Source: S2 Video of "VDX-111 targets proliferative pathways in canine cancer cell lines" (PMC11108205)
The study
The authors test VDX-111 (also called AMPI-109) on a panel of 30 canine tumour-derived cell lines, measuring viable cell number, cell death, migration, gene expression and signalling.

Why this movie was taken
It is one of three live-imaging movies, each of a different cell line at the same dose. This one shows CTAC, a canine thyroid carcinoma line, in 100 nM VDX-111 with 100 nM YOYO-1 in the medium. Cells carry NucLight Red (red), used to count cells; YOYO-1 (green) is a cell death indicator. The colours are overlaid on a greyscale transmitted-light image. Cells were plated at 1000 per well in a 96-well plate and left to adhere overnight before drug addition. Single panel, IncuCyte Zoom imager, images about every 6 h; the printed clock runs from day 0, 0:00 to day 2, 23:00 (71 h). Field 1.70 x 1.27 mm; scale bar 300 µm. No untreated control is shown in this file.

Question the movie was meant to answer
How do the number of cells and the number of dead cells change over time in this line at this dose?

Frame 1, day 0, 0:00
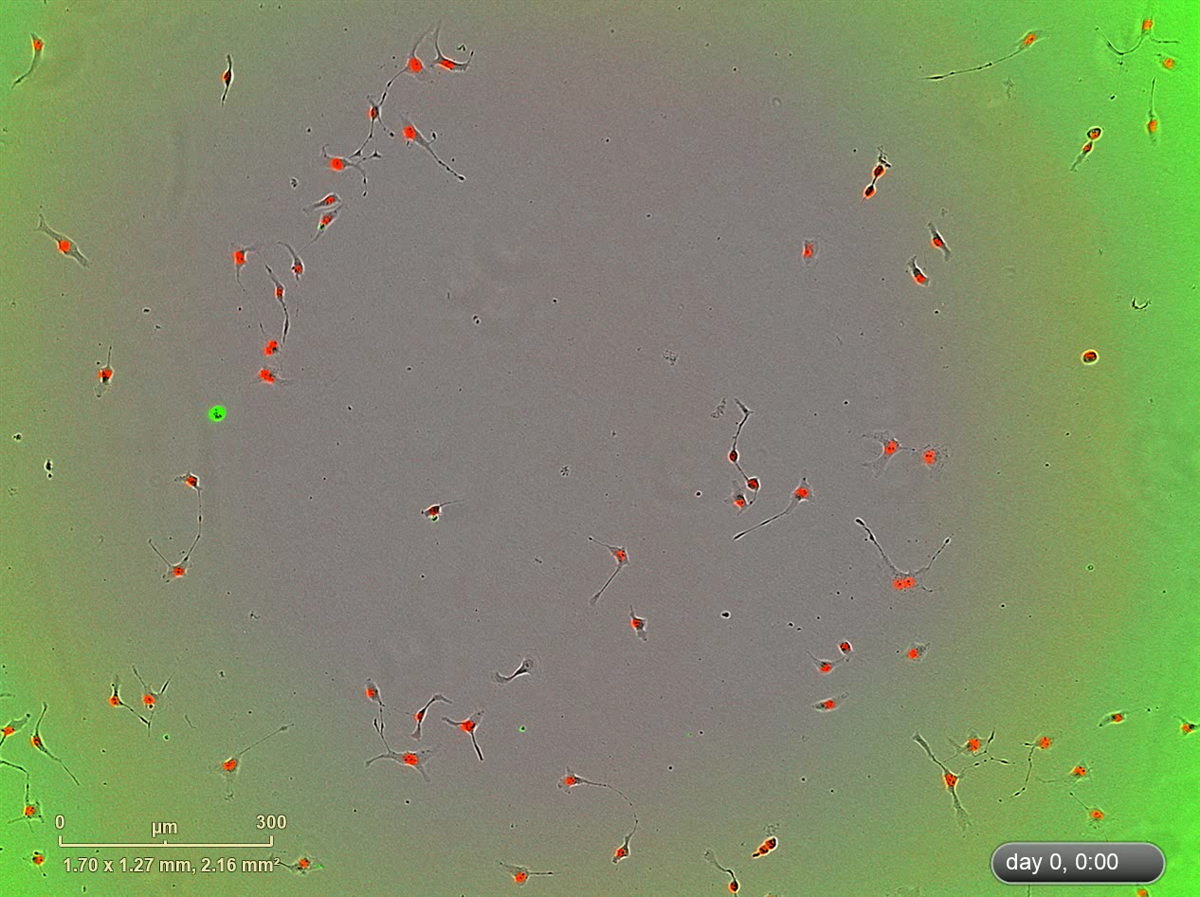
CTAC cells are canine thyroid carcinoma cells that attach to the plastic, crawl and divide. Each carries NucLight Red in its nucleus, so the number of labelled nuclei tracks the number of cells. YOYO-1 is excluded by an intact plasma membrane and fluoresces strongly on DNA once that membrane fails, so it reports late death, whether lytic or following apoptosis, but not which route was taken. VDX-111 is a vitamin D bromoacetate derivative; in human triple-negative breast cancer lines the same dose slowed growth and induced apoptosis without needing the vitamin D receptor [PMC4941275], and this frame cannot show the mechanism here. The experiment asks whether loss outpaces division at 100 nM.

At the start the population is sparse, roughly 70 cells, and mostly alive and attached. Most cells are spread into spindle or branched shapes, many with long, thin processes that are probably protrusions or trailing tails of motile cells. A few are compact and rounded, which could mean mitosis, poor attachment or early injury. Only one obvious YOYO-1-positive body is present, round and without visible nuclear label, probably a cell that died before or around plating; small positive specks beside a few labelled cells are likely debris. The broad YOYO-1-channel haze toward the field edges is uneven background, not death.

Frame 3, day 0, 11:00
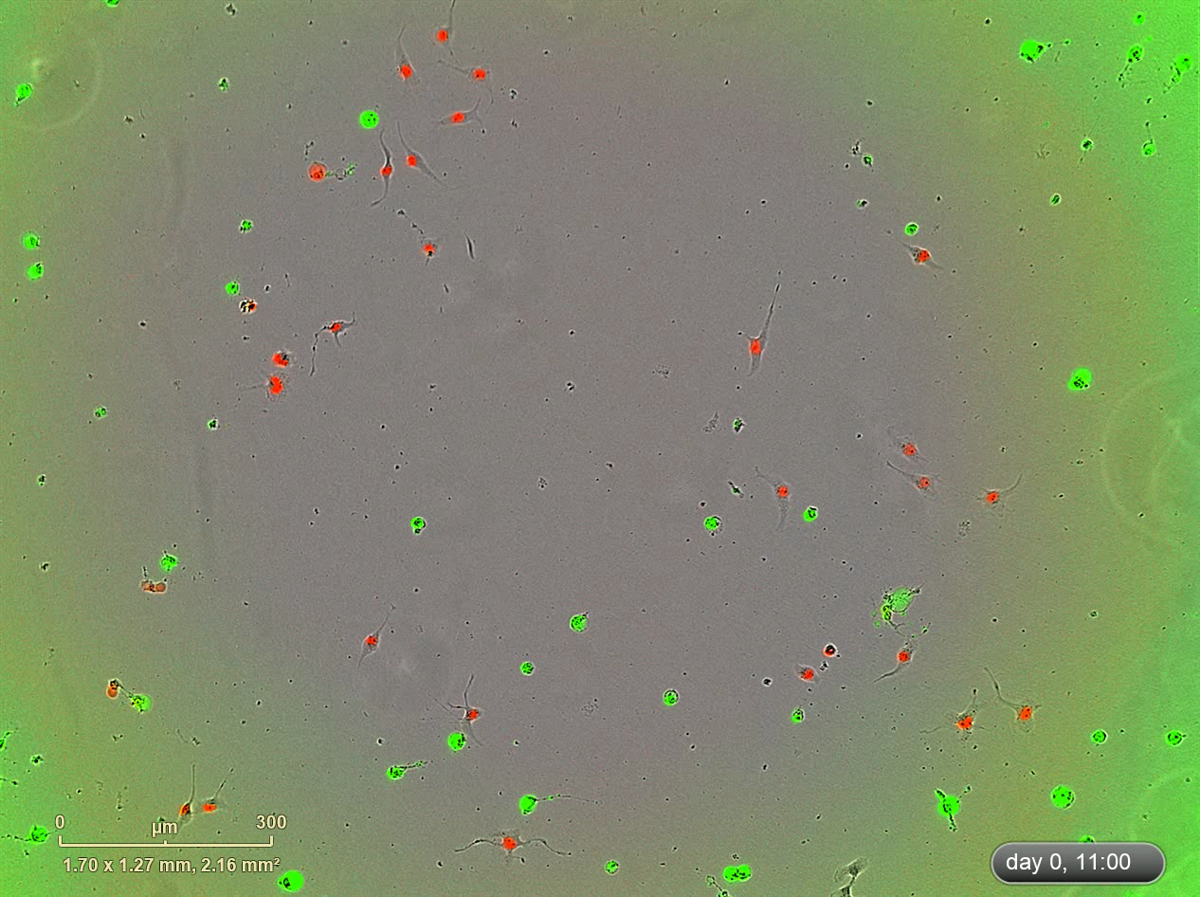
CTAC cells are now dying faster than they divide. Nuclei retaining NucLight Red fall from about 70 to roughly 30, while YOYO-1-positive bodies rise from one to around 45. The collapse is not steady: by 5 h only about a dozen bodies had taken up YOYO-1 and about 70 nuclei were still labelled, so the bulk lost membrane integrity between 5 and 11 h. Dead cells no longer show NucLight Red, probably because the protein leaks out or degrades once the membrane fails.

Some cells that had rounded up with their label intact at 5 h are replaced by YOYO-1-positive bodies in the same places, so rounding precedes membrane failure. Many corpses are small and surrounded by fragments, which suggests apoptosis followed by secondary lysis; others are larger and diffusely stained, or keep a process, so a lytic route is also possible. One large corpse was a cell with two nuclei at 0 h, retracted among fragments at 5 h, so paired nuclei do not always mean successful division. Survivors remain spread and have changed position. The speed points to killing rather than growth arrest alone, but without an untreated control it cannot be assigned to VDX-111.

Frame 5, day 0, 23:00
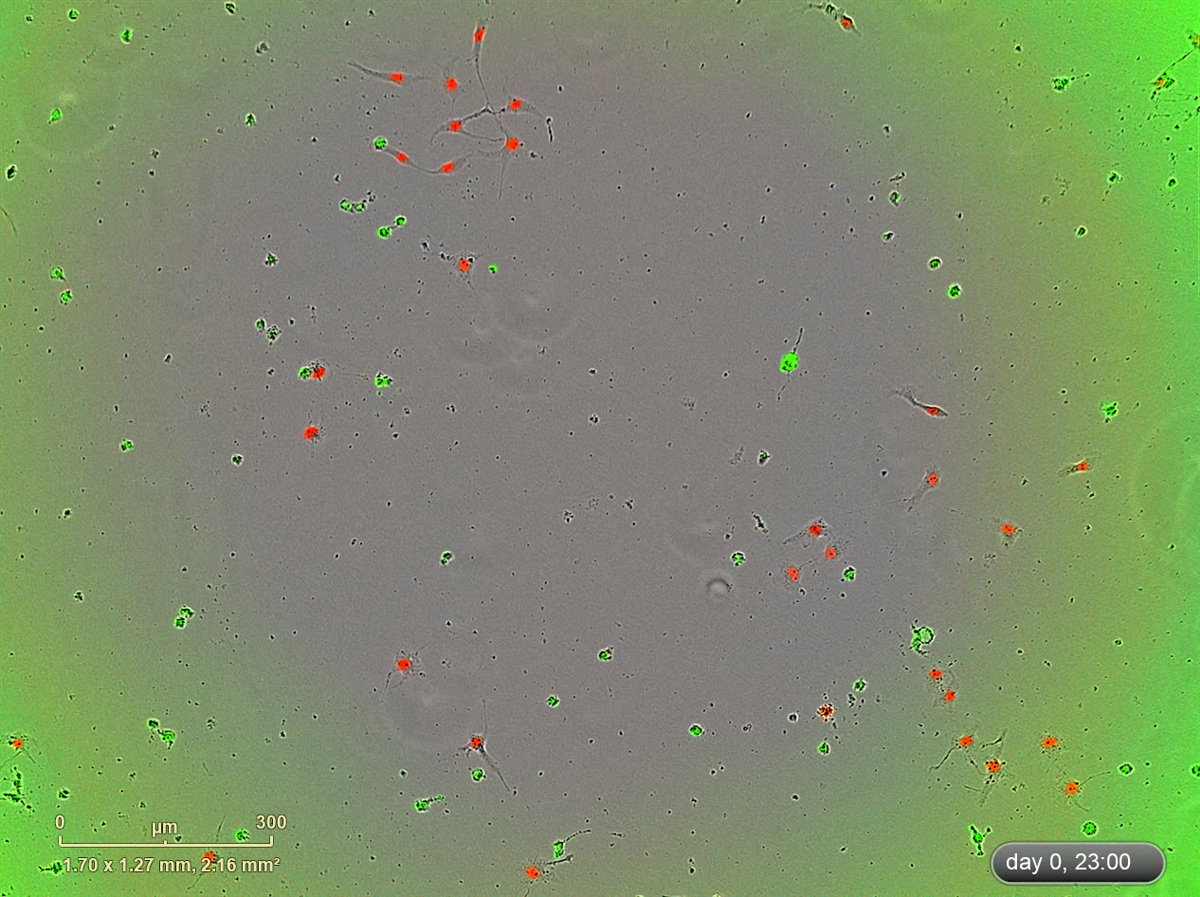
CTAC losses are now roughly balanced by division. About 30 nuclei still carry NucLight Red, much as at 11 h, but the population is turning over. Near one edge of the field, two neighbouring spread cells become four: one has paired daughter nuclei by 17 h, and the other appears to divide by 23 h. A nearby cell is also replaced by a close pair. The early wave has therefore spared cells that can still complete the cycle, perhaps because they are less sensitive or effective exposure has fallen.

Death continues more slowly. Some cells shrink into beaded clusters that still hold NucLight Red, and at least one such cluster later takes up YOYO-1. This order strengthens the case for apoptosis followed by membrane failure. An isolated spindle cell rounds, then becomes YOYO-1-positive while keeping its process. Many older corpses have shrunk and dimmed, probably as DNA degrades or disperses, so the YOYO-1 count at any moment underestimates cumulative death.

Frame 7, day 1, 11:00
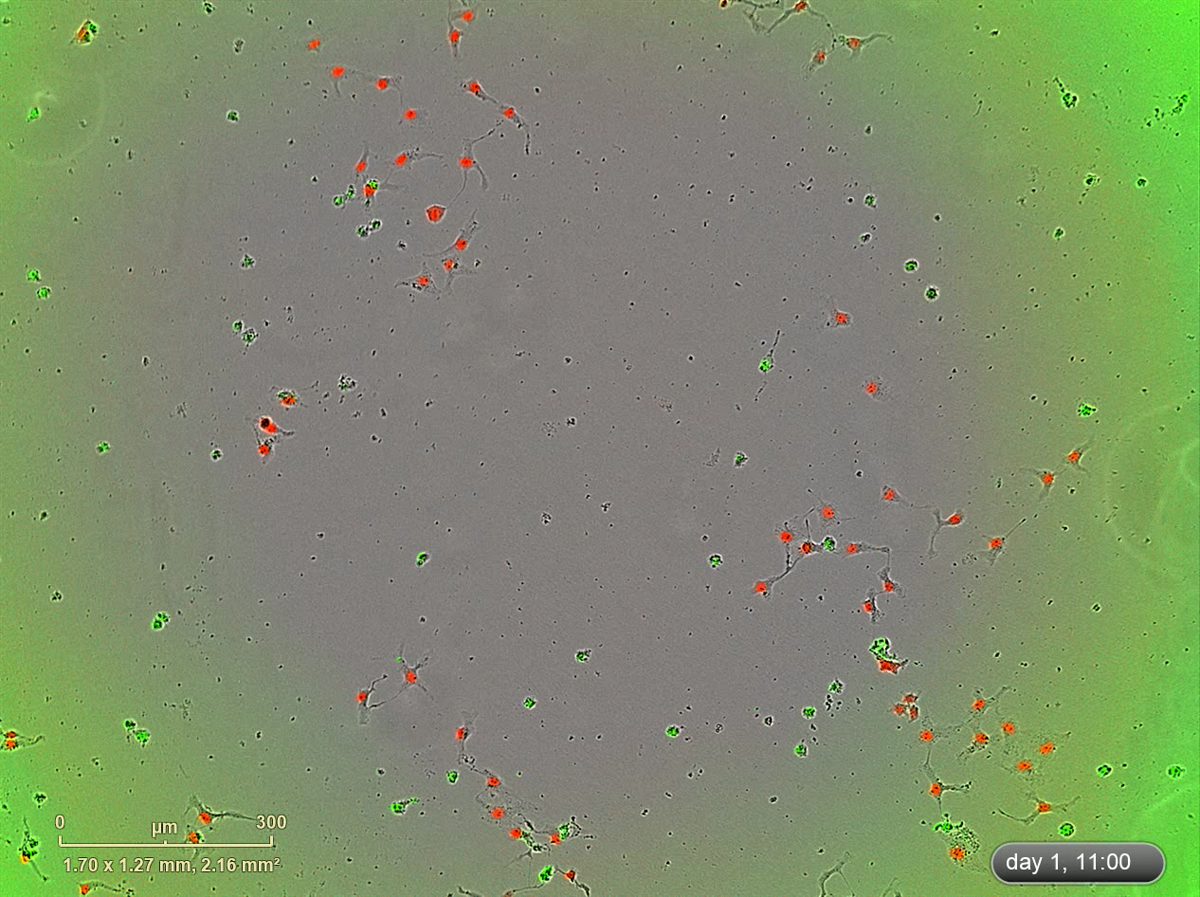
The surviving CTAC cells are now in net growth. Nuclei carrying NucLight Red roughly double in 12 h, from about 30 to about 60, so division now clearly outpaces death and the count is nearing its starting level. Many survivors complete mitosis: at 5 h several lone cells have become compact pairs, and by 11 h at least two of these pairs have respread and crawled apart. Doubling this fast suggests many cells divided within the same window, perhaps after a shared delay, with some probably migrating in from outside the field.

Few cells newly take up YOYO-1. One shrunken, beaded cell that still held NucLight Red at 23 h was YOYO-1-positive by 5 h, again fitting apoptosis followed by membrane failure. Older corpses keep fading, including the one with a process. A tight cluster of three small labelled bodies could be recent daughters or a fragmenting cell. Regrowth could reflect less sensitive survivors or waning drug exposure; this movie cannot separate them.

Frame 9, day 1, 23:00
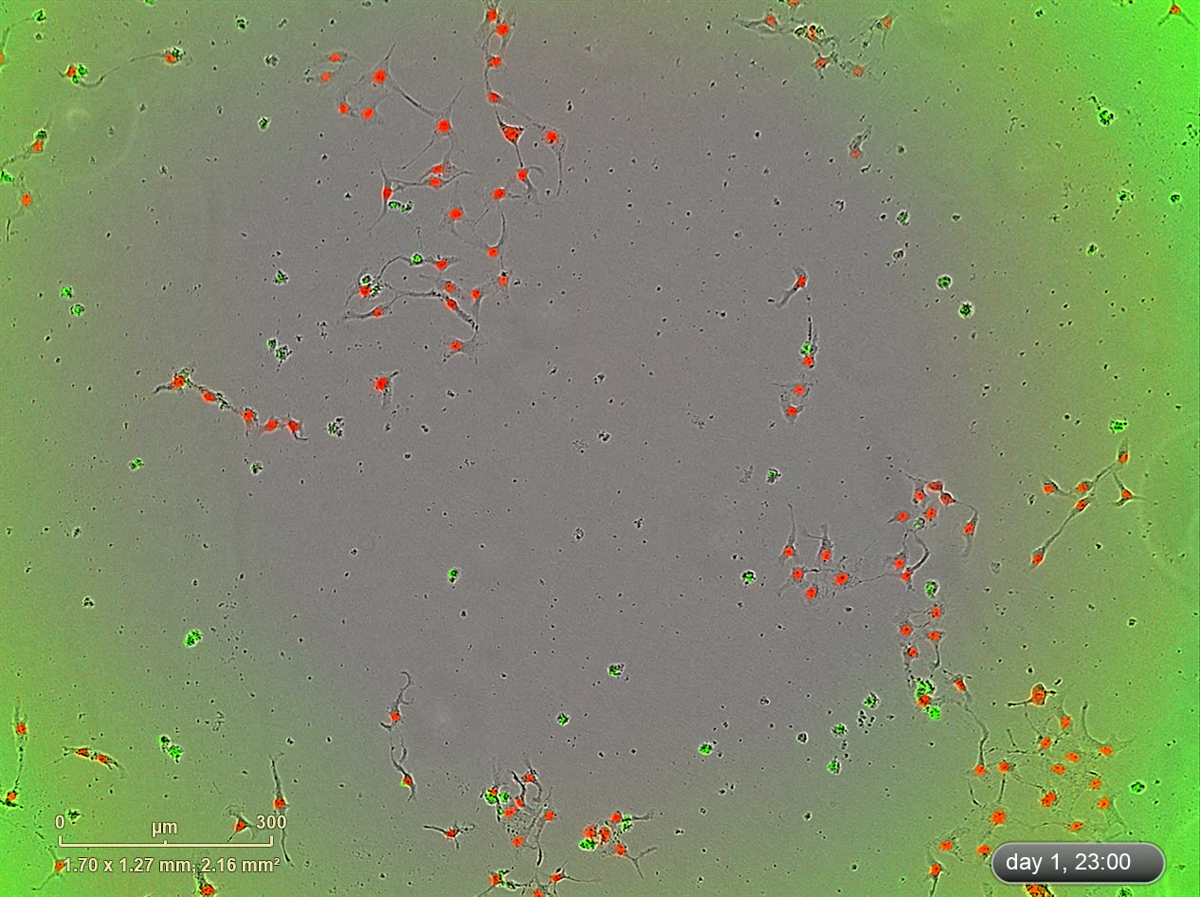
The surviving CTAC cells keep expanding, with death now a minor counterweight. Nuclei carrying NucLight Red rise from about 60 to roughly 110, well past the starting count of about 70, while few new bodies take up YOYO-1. This second near-doubling in 12 h implies frequent division, probably helped by immigration. Two cells beside an old corpse are joined by two more by 23 h, and groups elsewhere fill in the same way, so local proliferation probably drives much of the rise. The cells still spread, extend long processes and migrate, so 100 nM VDX-111 is not holding this surviving population in arrest.

Living cells also touch and apparently drag corpses. In one chain, a labelled cell with YOYO-1-positive material on it is well spread by 23 h. Overlap of the two signals therefore need not mean death, which weakens the earlier inferences of apoptosis from clusters carrying both. Adhesion or engulfment could explain this contact; this resolution cannot decide.

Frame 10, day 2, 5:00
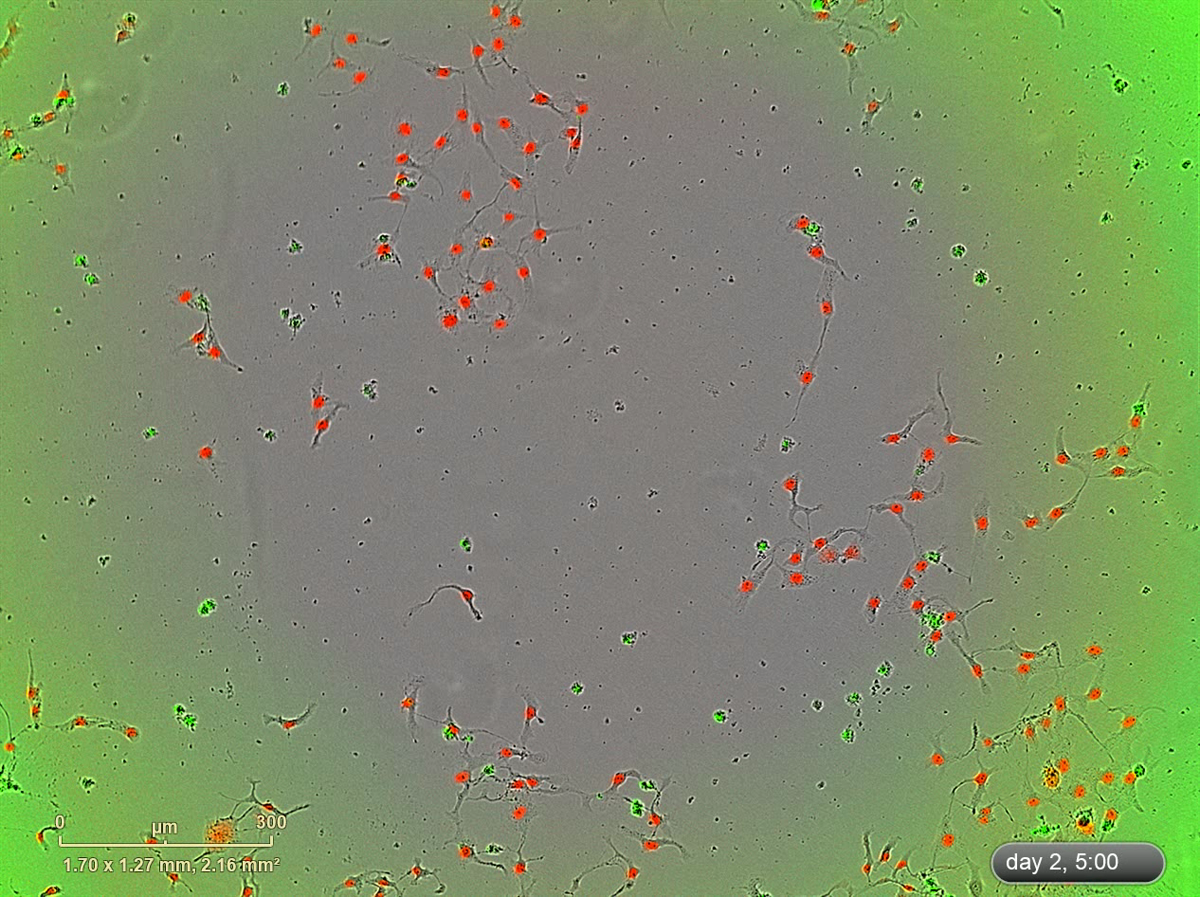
The surviving CTAC population is still expanding: NucLight Red nuclei rise from about 115 to roughly 150. Some of this gain comes from a shift of the field, but in the ground visible at both times the rise is still about 20% in 6 h. That is slightly below the average of the previous 12 h, so any slowing is small and tentative. Motility remains strong. Measured against free corpses, which hold their relative positions, a chain of five cells has broken into smaller groups, and a larger cluster has become more crowded. The cells probably keep remodelling their attachments as they disperse and regroup.

Death may be picking up slightly. In the dense colony, two compact bodies now carry both NucLight Red and YOYO-1, with additional YOYO-1-positive bodies close by, probably cells losing membrane integrity. A similar body in the upper cluster is less certain, because a nearby corpse has vanished from its old place and may be carried there by a living cell. A large corpse has travelled roughly 60 µm with the spread cells it touched, supporting adhesion or uptake. Near the scale bar, an enlarged cell with diffuse, speckled label could be swelling, multinucleate or abnormal in division.

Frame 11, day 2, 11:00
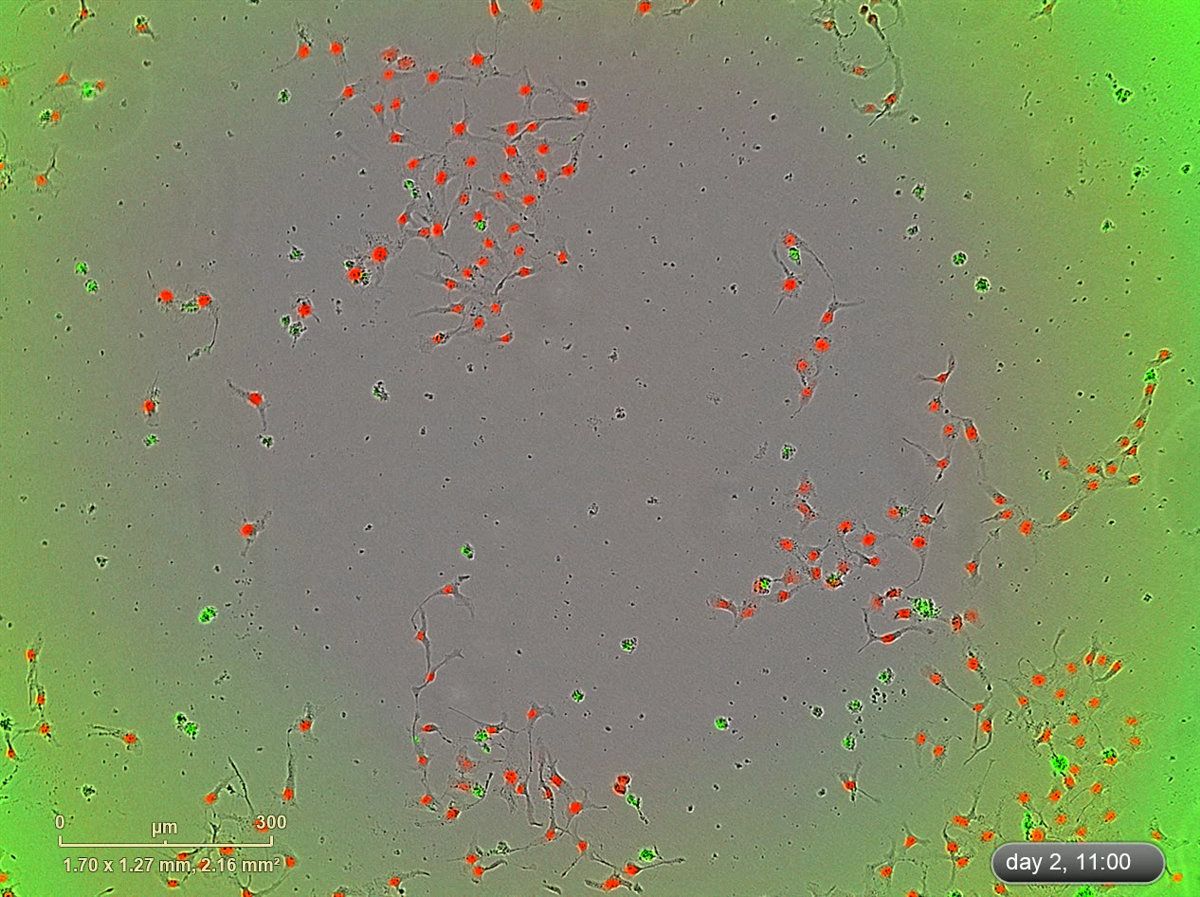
The surviving CTAC cells are still in strong net growth. Nuclei carrying NucLight Red rise from about 150 to roughly 205, a gain near 30% in the ground visible at both times, so expansion has not slowed. The upper colony gains cells and becomes denser, and new neighbours appear in the groups beyond it, consistent with local division plus migration. Near the lower edge, a cell beside a corpse is now a compact, rounded pair, probably new daughters, though early death could look similar.

Death remains a minor loss. In the dense colony, the two bodies carrying both signals are gone; a body near one of them now shows only YOYO-1, as expected if that cell lost its nuclear label after membrane failure. In the upper colony, the doubtful body has become a corpse against a labelled nucleus, so carriage remains possible. A cell flanked by dead material has moved about 50 µm with similar material still attached, further supporting adhesion or uptake.

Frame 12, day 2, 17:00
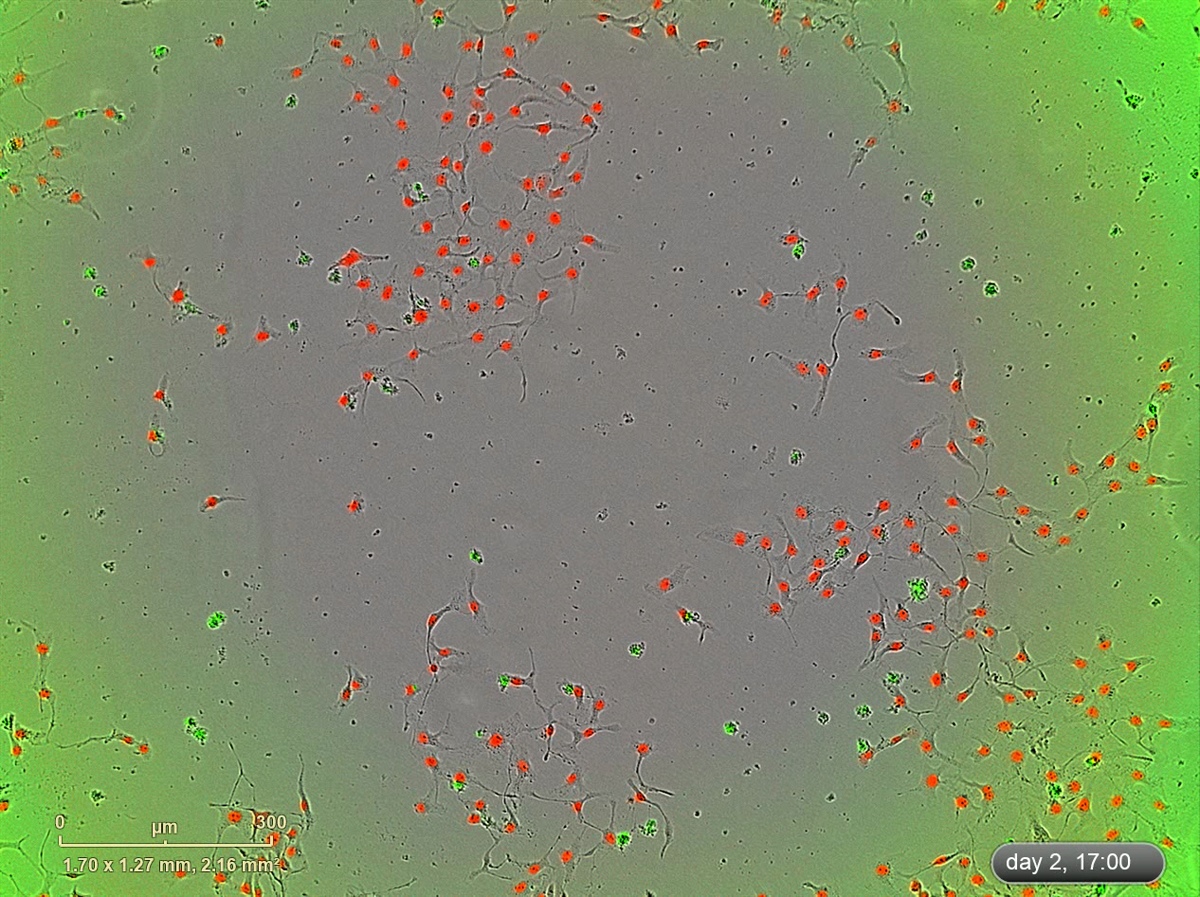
The CTAC survivors remain in net growth: nuclei retaining NucLight Red rise from about 205 to roughly 255, while YOYO-1-positive bodies show no matching increase. Division is probably the main source, with some immigration. The compact pair near the lower edge has been replaced by two spread cells with no additional corpse, favouring recent daughters over early death. In the upper colony, a rounded cell with a bright rim is probably in mitosis, though rounding alone cannot prove it.

The colonies are also spreading outward and linking up. The upper colony loosens and extends toward isolated neighbours, and cells now bridge the gap between the dense colony and the group above it. The cells keep clearing or dragging debris: left of the upper colony, one corpse of a close pair has left its place while its partner stayed, and another that a cell's tail was touching has gone. Several nearby living cells now carry similar material, supporting adhesion or uptake, so a falling corpse count partly reflects displacement.

